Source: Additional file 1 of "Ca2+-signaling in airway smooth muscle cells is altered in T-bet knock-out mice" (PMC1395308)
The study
The authors cut living lung slices from T-bet knock-out mice (Balb/C background), used as a model of asthma, and from wild-type Balb/C mice. They measure how airways respond to acetylcholine by video-microscopy, and calcium in single airway smooth muscle cells by two-photon microscopy.

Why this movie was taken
It is an example of the video-microscopy airway test. The file opens with a title card; the film that follows shows an airway in a lung slice from a T-bet knock-out mouse, treated with 100 nM acetylcholine. Single panel, phase-contrast, greyscale, no fluorescent marker. For this test, slices were about 200 µm thick, kept 2 to 4 days in culture, held under a nylon mesh and recorded at 0.5 frame/s. The card says playback is speeded up 8 times. No clock or scale bar is visible in the supplied frames, and the moment acetylcholine is added is not stated.

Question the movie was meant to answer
Does the cross-sectional area of the airway change after acetylcholine is added, and if so in which direction, how much and how fast?

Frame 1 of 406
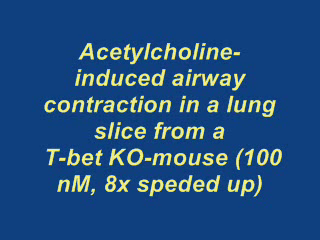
The system is a small airway in a living lung slice: a lumen lined by epithelium, much of it ciliated, and wrapped in smooth muscle that is tethered to the surrounding alveolar walls. In the intact lung, parasympathetic nerves release acetylcholine onto this muscle; here it comes from the bath. From other work, acetylcholine acts mainly on M3 muscarinic receptors, which work through Gq and phospholipase C to make IP3. IP3 releases calcium from the sarcoplasmic reticulum, and calcium-calmodulin then activates myosin light chain kinase, so myosin pulls on actin. Rho kinase can prolong the force by restraining myosin phosphatase. Shortening of the muscle narrows the lumen against the elastic pull of the parenchyma, so luminal area reads out the balance between the two.

T-bet drives Th1 differentiation; without it, T cells lean toward Th2, and these mice are reported to develop asthma-like airway changes. The slice removes circulating immune cells and central nerve input, so the test asks how the local tissue itself responds to 100 nM acetylcholine.

No tissue is visible yet. The title card announces a contraction, but the airway's resting calibre, muscle tone and ciliary activity cannot be judged until the film begins.

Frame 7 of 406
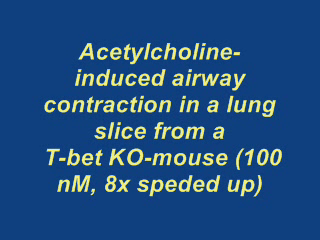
The airway is still not in view: the title card holds unchanged, so these frames say nothing about muscle tone, luminal area or ciliary beating. They also do not count as a resting baseline. The latency and speed of any narrowing can only be judged from the first tissue image onward, and because the moment of acetylcholine addition is not stated, a stable lumen at the start of the film would be needed to show that the muscle was at rest before the agonist acted.

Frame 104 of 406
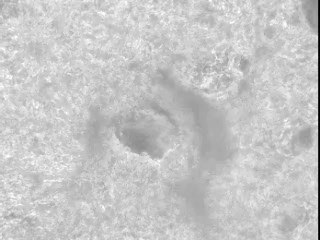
The airway is now in view with an open lumen, so whatever force its smooth muscle is making has not overcome the wall's stiffness and the outward pull of the surrounding alveolar tissue. The lumen is an irregular oval with a sharp, slightly scalloped epithelial border on one side. On the opposite side the wall seems to slope through the slice thickness, probably because the airway was cut obliquely, so the sharp border is the safer guide to luminal area.

The muscle is not resolved here; it should lie just outside the epithelium. A smooth, curved zone flanks the airway, probably loose peribronchial tissue or a companion vessel, though a gap in the slice is possible. If tethering is weaker there, that wall could move inward more easily.

This is the first calibre available for comparison, but not a proven resting baseline: the tissue film began at an unseen point after the card, and one image cannot show whether acetylcholine has already acted.

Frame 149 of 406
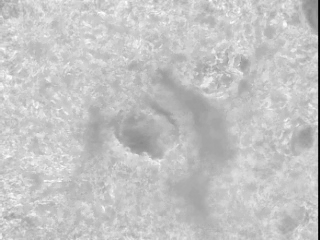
The airway holds its calibre over this interval, so force in its smooth muscle and the opposing load from wall and parenchyma appear balanced. The sharp epithelial border keeps its position relative to the surrounding tissue, with no sustained inward movement. This steadiness makes a resting baseline more plausible, but it could also mean steady tone, or acetylcholine that has not yet reached the muscle or raised enough force to shorten it.

The far wall does look different: its rim and the curved cleft beside it become more distinct, the lumen looks rounder, and small rounded bulges stand out along the epithelium. Alveolar texture softens over the same period, so a small focus or height change in the slice is the likelier cause, rather than dilation. The bulges are probably epithelial cell apices; muscle shortening can also fold the epithelium, but here it would have to occur without measurable narrowing. The rounder view supports the earlier idea of an obliquely cut wall.

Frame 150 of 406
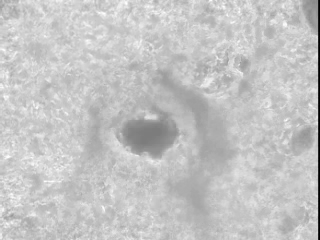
The airway has not visibly contracted in this step: its outline is preserved while the interior of the lumen changes. The scalloped border and the side rims keep their places, and the surrounding parenchyma shows no inward movement, as it should if smooth muscle had pulled on its tethers. The clear, dark part of the lumen instead becomes about two to three times larger, because the hazy wall or material that covered much of it no longer shows.

This happens within one step, at most about 2 s. The top of the lumen now looks flatter, and the cleft beside that wall shrinks to a short hook, but only there. A change in lumen contents or bath fluid when solution is exchanged, a shift in the height of the oblique wall, or an edit in the film could each explain it; none can be shown here.

If film was cut out at this point, it did not hide appreciable narrowing, because the tissue around the airway is where it was. The steady calibre up to frame 149 therefore still serves as a baseline, although lumen areas judged by darkness cannot be compared across this step. Whether acetylcholine has reached the muscle is not visible.

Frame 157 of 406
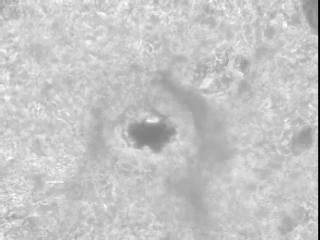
The airway is contracting: its smooth muscle now produces enough force to shorten against the wall and parenchyma, and the lumen loses roughly two-fifths of its area since frame 150. Tissue all around the airway moves toward it at the same time, which makes a bath disturbance or focus shift unlikely as the main cause. The scalloped border and the side wall away from the broad smooth zone move in most, while the wall beside the cleft moves little, so my first idea that weak tethering might free that wall is not supported.

The parenchyma on the flank away from the smooth zone is drawn in even beyond one airway width from the wall, whereas tissue beyond the smooth zone hardly moves. Tethers probably carry the pull well on one side, and the smooth zone, perhaps a vessel or a gap, seems to interrupt it on the other. The epithelial bulges stand out more, probably because the lining folds as its perimeter shortens.

Narrowing comes in two steps with still frames between. New images arrive about every third movie frame, as expected if each 2 s recording step is shown about three times, so this is sparse sampling and not pulsatile contraction. The interval is then probably about 4 s, and more than a quarter of the lumen goes in the first step. Acetylcholine-driven calcium release and myosin activation probably underlie it, though calcium is not visible here.

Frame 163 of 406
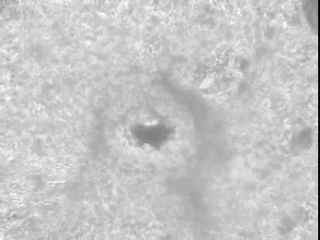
The smooth muscle is still shortening, so the airway loses about another third of its luminal area. The advance comes in two inward steps with still frames between, probably two recordings 2 s apart, so the interval is about 4 s. Because narrowing continues, the muscle has not yet reached balance with its load, although it removes less than half as much area per step as before. Such slowing would be expected if shorter muscle generates less force while the stretched parenchyma resists more, but this interval is too brief to prove it.

The wall beside the cleft now moves in along with the scalloped border, so its near stillness in the last interval was temporary. The lining crowds into angular folds, and epithelial bulges bunch along one side wall, consistent with its perimeter being compressed by the muscle. On that same flank the parenchyma moves toward the airway even more than one airway width away, while tissue beyond the broad smooth zone scarcely moves, supporting transmission through tethers that are intact mainly on one side. Sustained myosin cycling, probably driven by acetylcholine-evoked calcium signalling, would explain the continuing contraction.

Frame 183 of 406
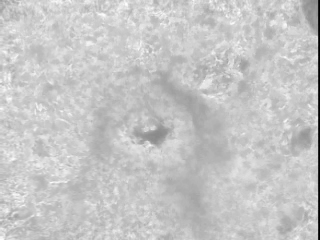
The smooth muscle keeps shortening but more slowly, so the airway loses nearly half of its remaining lumen over an interval of probably about 13 s. Half of that loss falls in the first third of the interval, as the scalloped border and the wall beside the cleft close together; the lumen then creeps smaller. This strengthens the earlier suggestion that narrowing is slowing, as expected when shortened muscle approaches balance with its rising load, though slower cross-bridge cycling could contribute. The muscle has not clearly reached a plateau, and about four-fifths of the frame-150 lumen is now gone.

The lining fills the space as it is squeezed: epithelial bulges crowd into one corner and along the scalloped border, breaking the lumen into a small, angular cleft. Epithelium compresses little, so a shorter perimeter probably forces it to fold and thicken inward. Tissue just outside the original lumen has drawn into a ring only about one-fifth shorter than at frame 150, so modest shortening has a large effect on the lumen.

The surrounding tissue still moves inward, by at least as much area as the lumen loses. The pull again reaches far into the parenchyma on the flank away from the smooth zone and little beyond that zone, so tethers are still transmitting it. No relaxation is visible.

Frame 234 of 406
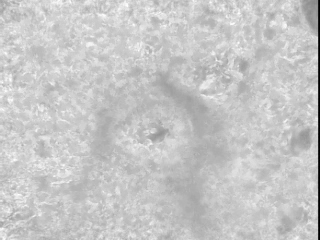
The smooth muscle is still holding its force and shortening a little further, so the airway goes on closing slowly and loses roughly two-thirds of its remaining open cleft over probably about 33 s. The absolute loss per frame is smaller than before, which supports a muscle approaching balance with its load, but closure continues to the end, so this is not yet a plateau. No relaxation is visible.

Closure is asymmetric: the end of the lumen with the crowded epithelial bulges fills in first, leaving a slit at the opposite corner. The surrounding wall moves a shorter distance than the lumen edge, as geometry requires of a wide ring closing a narrow cleft, yet the area it gives up is about as large as the area the cleft loses. The muscle's inward pull is therefore enough to account for this closure, with the folded lining passively occupying the space. Tissue rising through the focal plane could also fill that end, and trapped mucus or loose cells cannot be excluded, so visible area may overstate the loss.

Persistent closure fits sustained muscarinic drive, probably through continued calcium signalling and Rho kinase restraint of myosin phosphatase; slowly cycling cross-bridges could also help hold force.

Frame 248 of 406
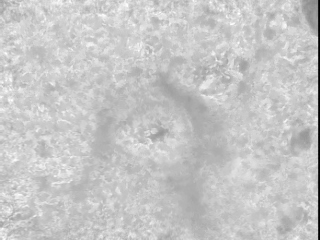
The airway is still closing at its slow pace: its smooth muscle has not come to a standstill. Over probably about 9 s the remaining slit loses roughly a third of its small area. That is little tissue in absolute terms, but as a fraction it is no slower than before.

The surroundings agree. Tissue around the airway keeps creeping inward, mainly on the flank away from the broad smooth zone, and its rate does not fall below that of the last interval. The shift is too small to see easily in single frames, but it goes the same way on all sides, which a drift of the slice would not do. The muscle is therefore probably still shortening slightly against stretched tethers and crowded epithelium.

The rounded epithelial bulges at the lumen edge rearrange a little and press into the slit. They probably fold passively as the ring tightens, although ciliary beating or loose material could also move such small features, and the sampling is too slow to tell.

With no reopening visible, the muscle is not relaxing. Slow, continuing closure of this kind fits continued muscarinic drive and does not yet amount to a plateau.

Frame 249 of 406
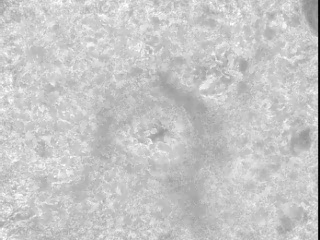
The airway keeps its constriction, with no measurable change in calibre over this step of at most about 2 s. The remaining cleft keeps its place and size, and the outer wall, the cleft beside it and the nearby parenchyma stay put. At the slow pace of the last interval almost nothing should change in so short a time, so this stillness does not by itself show that muscle force and load have balanced.

The fine texture sharpens at once and equally across the whole slice, including tissue far from the airway, which points to a video refresh rather than a tissue response. That differs from frame 150, where the change was concentrated inside the lumen. No hidden narrowing emerges here, so the slow closure seen up to frame 248 was not an artefact of a stale image.

The rounded epithelial bulges are redrawn in the same step, with those along the border clearer and those at the slit less distinct. Small rearrangements of the lining seen just before are therefore less secure than the change in lumen size.

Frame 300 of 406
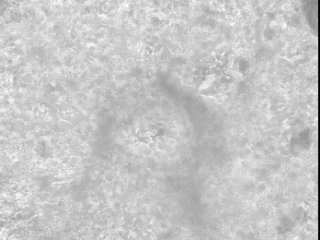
The airway creeps to near-complete closure, so its smooth muscle is still holding force and probably still shortening slightly. Over probably about 33 s, the last open slit shrinks gradually to a small, faint remnant, with no reopening.

The lining changes most visibly. The rounded epithelial bulges give way to narrow, branching furrows with sharp edges at the end that filled first, which suggests opposing folds pressing together. The surrounding tissue still creeps inward, by less than one-fiftieth of the original airway width and at less than half the earlier rate, again mostly on the flank away from the broad smooth zone. Small as it is, this movement is enough to close so small a gap. Slow settling of the compressed epithelium, or tissue shifting through the focal plane, could contribute.

Persistent constriction fits continued muscarinic drive, probably with calcium signalling and Rho kinase keeping myosin active. It gives no sign of rapid desensitisation strong enough to relax the muscle.

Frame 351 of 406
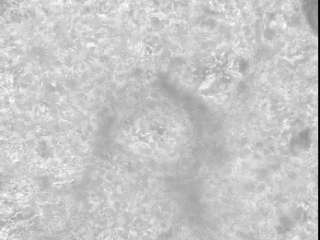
The airway stays closed, its smooth muscle holding force with very little further shortening. Over probably about 33 s the outer wall, the cleft beside it and nearby parenchyma almost keep their positions; what movement remains is a slight inward creep, slower again than in the last interval, and nothing reopens.

The remaining change is in the lining. A rounded profile beside the last slit is lost by mid-interval, the branching furrows become less distinct, and the slit becomes a small, diffuse dark patch. Opposing epithelial folds are probably settling into closer contact, though slight movement through focus, trapped mucus or cilia could contribute.

With the visible lumen almost gone, its area no longer reports muscle force well: the muscle could gain or lose some tension without changing it. The continuing creep of the surrounding tissue is now the better guide, and it argues against a loss of tension without proving a gain. Persistent closure therefore fits continued muscarinic drive, but cannot show whether calcium signalling remains high or slowly cycling cross-bridges now hold the load. My frame 300 argument against desensitisation holds only for a loss of force large enough to reopen the airway.

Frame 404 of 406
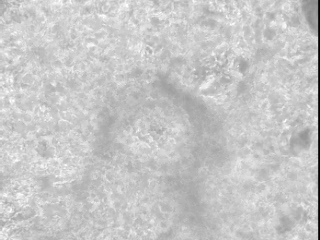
The airway stays closed and its smooth muscle shows no sign of relaxing. Over the last half-minute or so of the film the outer wall, the cleft beside it and nearby parenchyma hold their positions, with only a trace of inward creep, so contraction is now close to a plateau. The furrows between the epithelial folds persist, and the last dark patch only becomes a little fainter and grainier at the end, when texture is redrawn across the whole slice and the final image is then held, so this is not clear evidence of further closure.

The muscle is probably still held shortened by muscarinic drive, with folded epithelium now blocking further narrowing; agonist washout would be needed to test whether the closure reverses.

Overall, luminal area falls by about four-fifths between frames 150 and 183, probably in about 20 s, then creeps to near-complete closure over a little more than two further minutes. Latency remains unknown. This single airway, without a wild-type comparison or calcium signal, cannot show whether T-bet loss strengthens the response or how.

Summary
Smooth muscle around a small airway shortens and narrows the lumen against the wall and the elastic pull of the alveolar tissue. From other work, acetylcholine drives this through M3 receptors, IP3-evoked calcium release and myosin activation, and Rho kinase helps sustain it. None of these steps is visible here.

The airway is open and steady at frames 104–149. At frame 150 the lumen abruptly looks darker, but the outline and surrounding tissue have not moved, so this is not contraction. Narrowing is visible from the next new image: the lumen loses about two-fifths of its frame-150 area by frame 157 and about four-fifths by frame 183. It then closes slowly, with about 95% lost by frame 249 and only a faint patch left at frame 404. The lining folds as its perimeter shortens, and the lumen never reopens.

New images arrive about every three movie frames. If each is one 2 s recording step, the fast phase lasts about 20 s and the slow phase a little over 2 min.

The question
The movie answers most of this. Luminal area falls, to near-complete closure. Frames 150, 157, 183, 249 and 404 show it, although late areas are unreliable because folds, mucus or focus could hide the remaining lumen.

The fall is fastest at the start: more than a quarter of the area goes in the first step, half within about 6 s and four-fifths within about 20 s, with slow closure afterward. These times rest on the inferred image repeats. Latency cannot be measured because the time of addition is not stated, and the card alone links the contraction to acetylcholine. Wild-type Balb/C airways also narrow with muscarinic agonist (PMC10279852), so one airway without a comparison cannot show what T-bet loss does.

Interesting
1. Modest shortening closes the lumen. A ring of tissue just outside the original lumen becomes only about one-fifth shorter by frame 183, while four-fifths of the lumen disappears. The tissue outside moves inward by at least about as much area as the lumen loses after frame 163, including the late phase, so the folding lining probably fills the space passively rather than closing it alone. I am fairly sure of the inward movement and less sure of the ring's exact shortening, because the muscle is not resolved; membrane and muscle labels in three dimensions would test it.

2. The pull is lopsided. Parenchyma on one flank, with its narrow smooth zone, is drawn toward the airway even beyond one airway width from the wall, while tissue beyond the broad smooth zone hardly moves. The broad zone's apparent narrowing happens mainly in the frame-150 step, so it is poor evidence of a vessel contracting. In another mouse slice, strain also varied near vessels, and spaces left around contracted vessels changed it locally (PMC4989902), so a weakly tethered gap or vessel is plausible here. I am sure of the asymmetry and unsure of the cause; a vessel or collagen marker would help.

3. Closure is fast, then slow, without relaxation. Rising load, slowly cycling cross-bridges or sustained calcium signalling could explain this. In the paper's companion calcium movie, a muscle cell region given the same dose brightens about threefold and is still about twice baseline at the end, but that is a different airway. In mouse slices, contraction follows the frequency of calcium oscillations (PMC1459146). The pattern is clear, the mechanism uncertain; washout, Rho kinase inhibition and simultaneous calcium imaging would help.

